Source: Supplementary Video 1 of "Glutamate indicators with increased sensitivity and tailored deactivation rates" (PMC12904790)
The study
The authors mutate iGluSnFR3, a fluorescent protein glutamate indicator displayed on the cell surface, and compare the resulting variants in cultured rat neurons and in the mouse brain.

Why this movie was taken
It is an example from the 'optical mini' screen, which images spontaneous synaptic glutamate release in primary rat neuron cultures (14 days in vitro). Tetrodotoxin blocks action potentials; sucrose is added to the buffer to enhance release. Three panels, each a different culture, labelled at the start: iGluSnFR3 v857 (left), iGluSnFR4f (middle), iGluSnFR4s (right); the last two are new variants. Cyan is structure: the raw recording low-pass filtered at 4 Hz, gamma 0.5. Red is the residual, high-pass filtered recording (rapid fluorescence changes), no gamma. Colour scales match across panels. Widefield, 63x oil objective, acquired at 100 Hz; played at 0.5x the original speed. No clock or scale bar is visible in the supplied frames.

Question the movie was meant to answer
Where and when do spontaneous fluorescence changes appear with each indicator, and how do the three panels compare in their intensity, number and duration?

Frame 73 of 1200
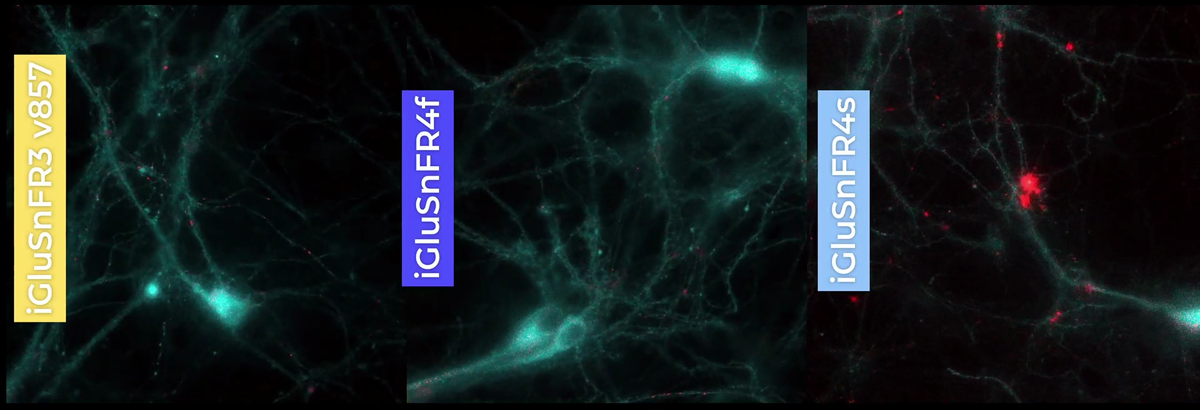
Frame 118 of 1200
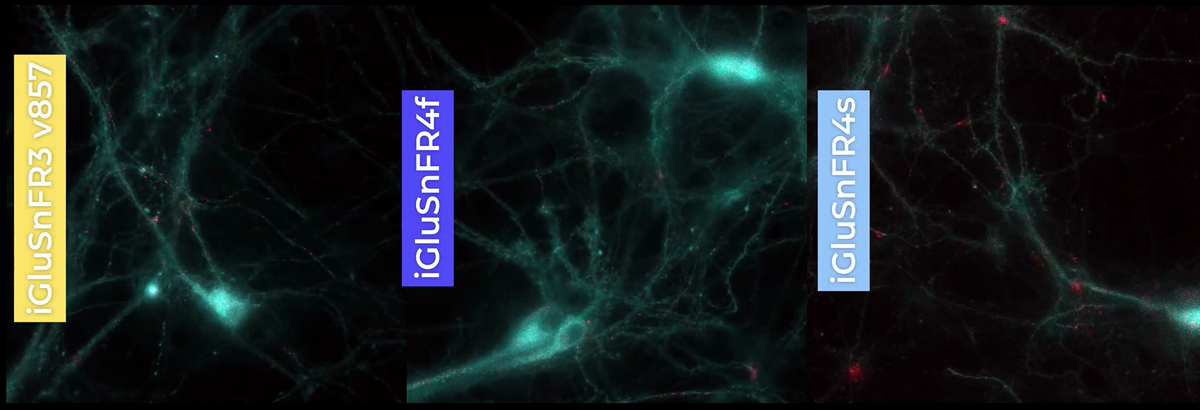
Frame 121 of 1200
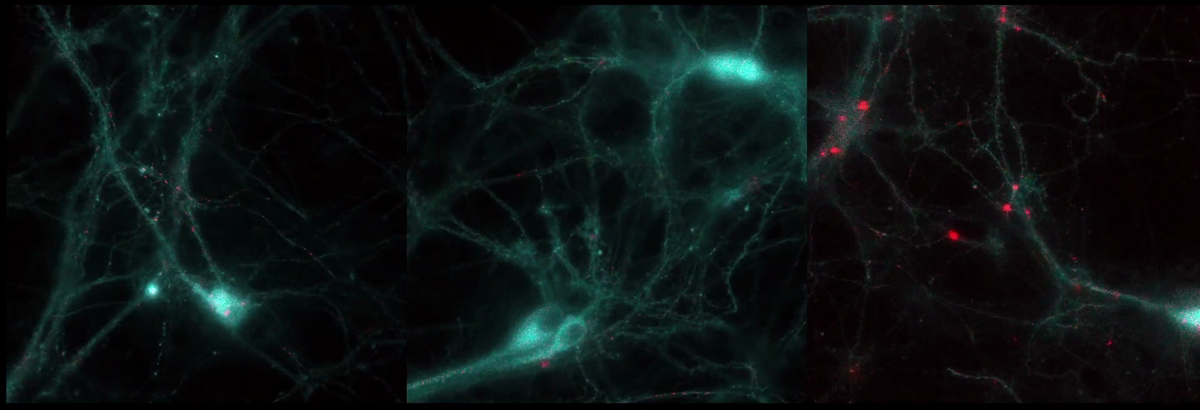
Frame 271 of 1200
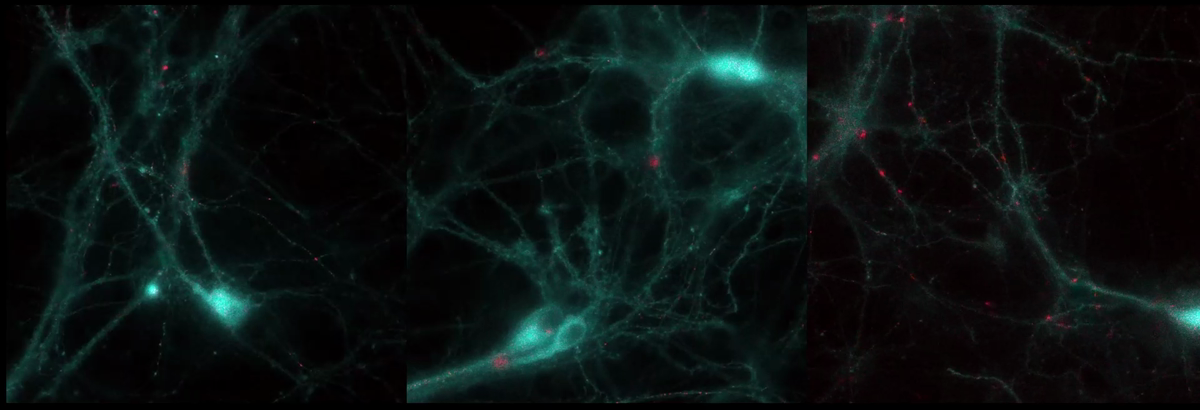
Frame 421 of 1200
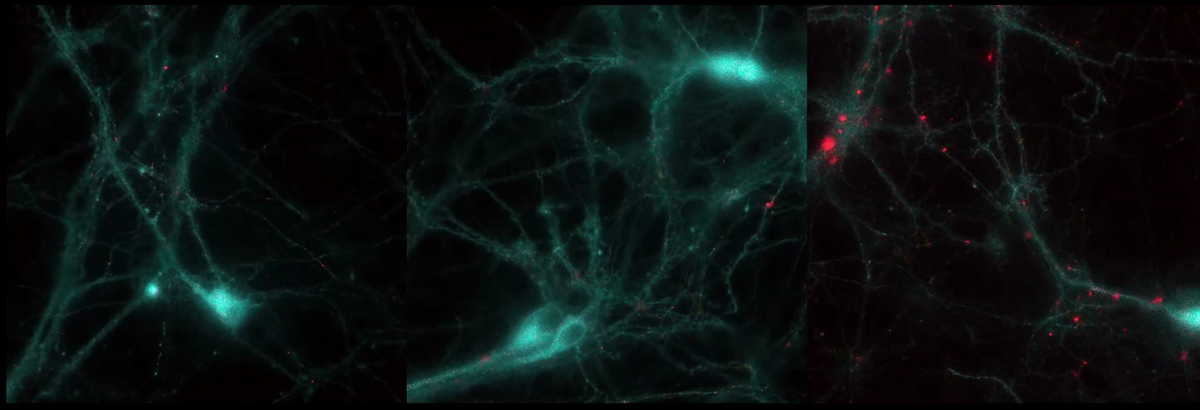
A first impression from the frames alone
A second small dash creeps along the main dendrite bundle toward the cell body, more slowly than the crossing-neurite dash. A thin streak on one side of the bundle lies progressively nearer the fork at 121, 137, 172, 206, 240, 271, 377 and 411-421, then changes little by 445. It covers a little over a tenth of the close-up width. The slow, one-way, persistent motion fits transport of an indicator-bearing carrier in a dendrite or an axon running beside it. The lower apparent speed could mean different cargo, pauses or a different neurite type. The progression is visible in the close-ups; the cargo identity is inference.

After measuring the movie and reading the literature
Bright particles travel along neurites in movie
In a movie meant to show flashes of glutamate release, small bright particles also glide steadily along nerve fibres, probably carriers transporting the fluorescent sensor; the one examined leaves the main bundle along a crossing fibre instead of entering the visible cell body.

Neurons ship membrane proteins along microtubules, so an over-expressed surface sensor should be visible in transit. That is the likeliest account of what the first reader saw. The tests that would prove it, blocking motors or labelling the cargo and the process, cannot be run on this movie.

The dash itself is real. A kymograph along the thin fibre at the edge of the bundle shows one unbroken slope, mean 0.0875 px per frame with almost no backward steps. The slope vanishes when frames are shuffled or the path is shifted sideways, and the blue structure channel carries it too. Green is too weak to serve as independent evidence: free tracking there failed. The field drifts by at most 0.06 px and resting puncta stay put.

Three details of the report are wrong or unsupported. The dash does not settle at frame 445. It does not head for the visible cell body: a second kymograph follows it onto the crossing neurite until about frame 1000, with short ambiguous crossings near 800-900. And it is not the slow one: two crossing-neurite tracks move half as fast, a later bundle dash twice as fast.

It is not alone. An automatic count finds 31, 45 and 14 directed tracks in the v857, 4f and 4s panels, against shuffle means of 4, 6 and 4 and maxima of 10, 12 and 7. Chance links may make up about a seventh to a quarter, and there is one field per indicator, so the panels cannot be ranked. Two opposite slopes lie on the same path, though tracking confirmed them in green only.

I infer organelle transport, probably of sensor-bearing membrane and probably in an axon. A moving autofluorescent or degradative organelle is not excluded. Absolute speed is unsafe: at roughly 0.5 um per px it would exceed 4 um/s if each frame is 10 ms, or be about 1.8 um/s if the movie spans 30 s. Both are above published means of 0.35-0.73 um/s, a mild mismatch I cannot resolve.

The practical point concerns the display. Red is labelled rapid change, yet this particle appears in it, with a 44-62 frame passage at four fixed points against a halving time near 4 frames for v857 flashes. Whether published site counts include such passages is untested.

The source text and figures examined do not mention transport; the Reporting Summary yielded no text and Video 2 cannot test it. Transport of fluorescent cargo is textbook biology: a new case of a known kind, of modest interest.

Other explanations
(1) Drift or focus: about 1%; static puncta fixed, crossing directions. (2) Successive minis at neighbouring synapses: about 2% for this dash; continuous slope, long dwell. It may account for part of the 4s count, where minis are densest. (3) Travelling glutamate wave or moving release source: about 2%; compact for hundreds of frames and visible in blue. (4) Moving autofluorescent or degradative organelle, not sensor cargo: about 15%; not excluded without a second colour. (5) Codec or display-filter artefact: about 1% as cause of the slope; off-path and shuffle controls. It does affect visibility. (6) Dendritic rather than axonal transport: about 35%; leaving the bundle along a thin crossing fibre favours an axon, but nothing labels it.

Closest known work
Nearest opened: PMC1180452 (keyword passages). BDNF-GFP puncta in cultured cortical neurons move both ways, 0.73 +/- 0.26 um/s in axons, 0.47 +/- 0.23 in dendrites. Same: directed fluorescent puncta in cultured neurites. Different: secreted cargo, known process type, known clock. PMC2915926 (passages): YFP-Kv1.2 puncta, bidirectional in hippocampal axons, mean 0.35 um/s anterograde, 0.71 with Kvb2; a membrane protein, not a sensor. PMC10250197 (passages): iGluSnFR3 optical minis and membrane-display screen; returned passages do not mention moving carriers. PMC9917459 (passages): intracellular, probably ER, sensor signal, not described as moving. PMC9718525 and PMC5132087: abstracts only. Left as new: only that such particles are visible in optical-mini recordings of this indicator family and appear in the rapid-change display.

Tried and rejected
Free tracking: failed in green for the bundle dash and in red for two reverse tracks (jumped to neighbours). Clock from power spectra and mini decay: no clear 4 Hz corner at 100 Hz frames, time base unresolved. Frame differences repeat every 4 stored frames, probably codec, no exact duplicates. Best-slope values on short or mini-dense paths (M top, R 1085) are unreliable; M top shows no clear track. Red leading cyan was tested and not found. Literature searches found no report of iGluSnFR carriers confounding minis; weak evidence in a limited corpus.

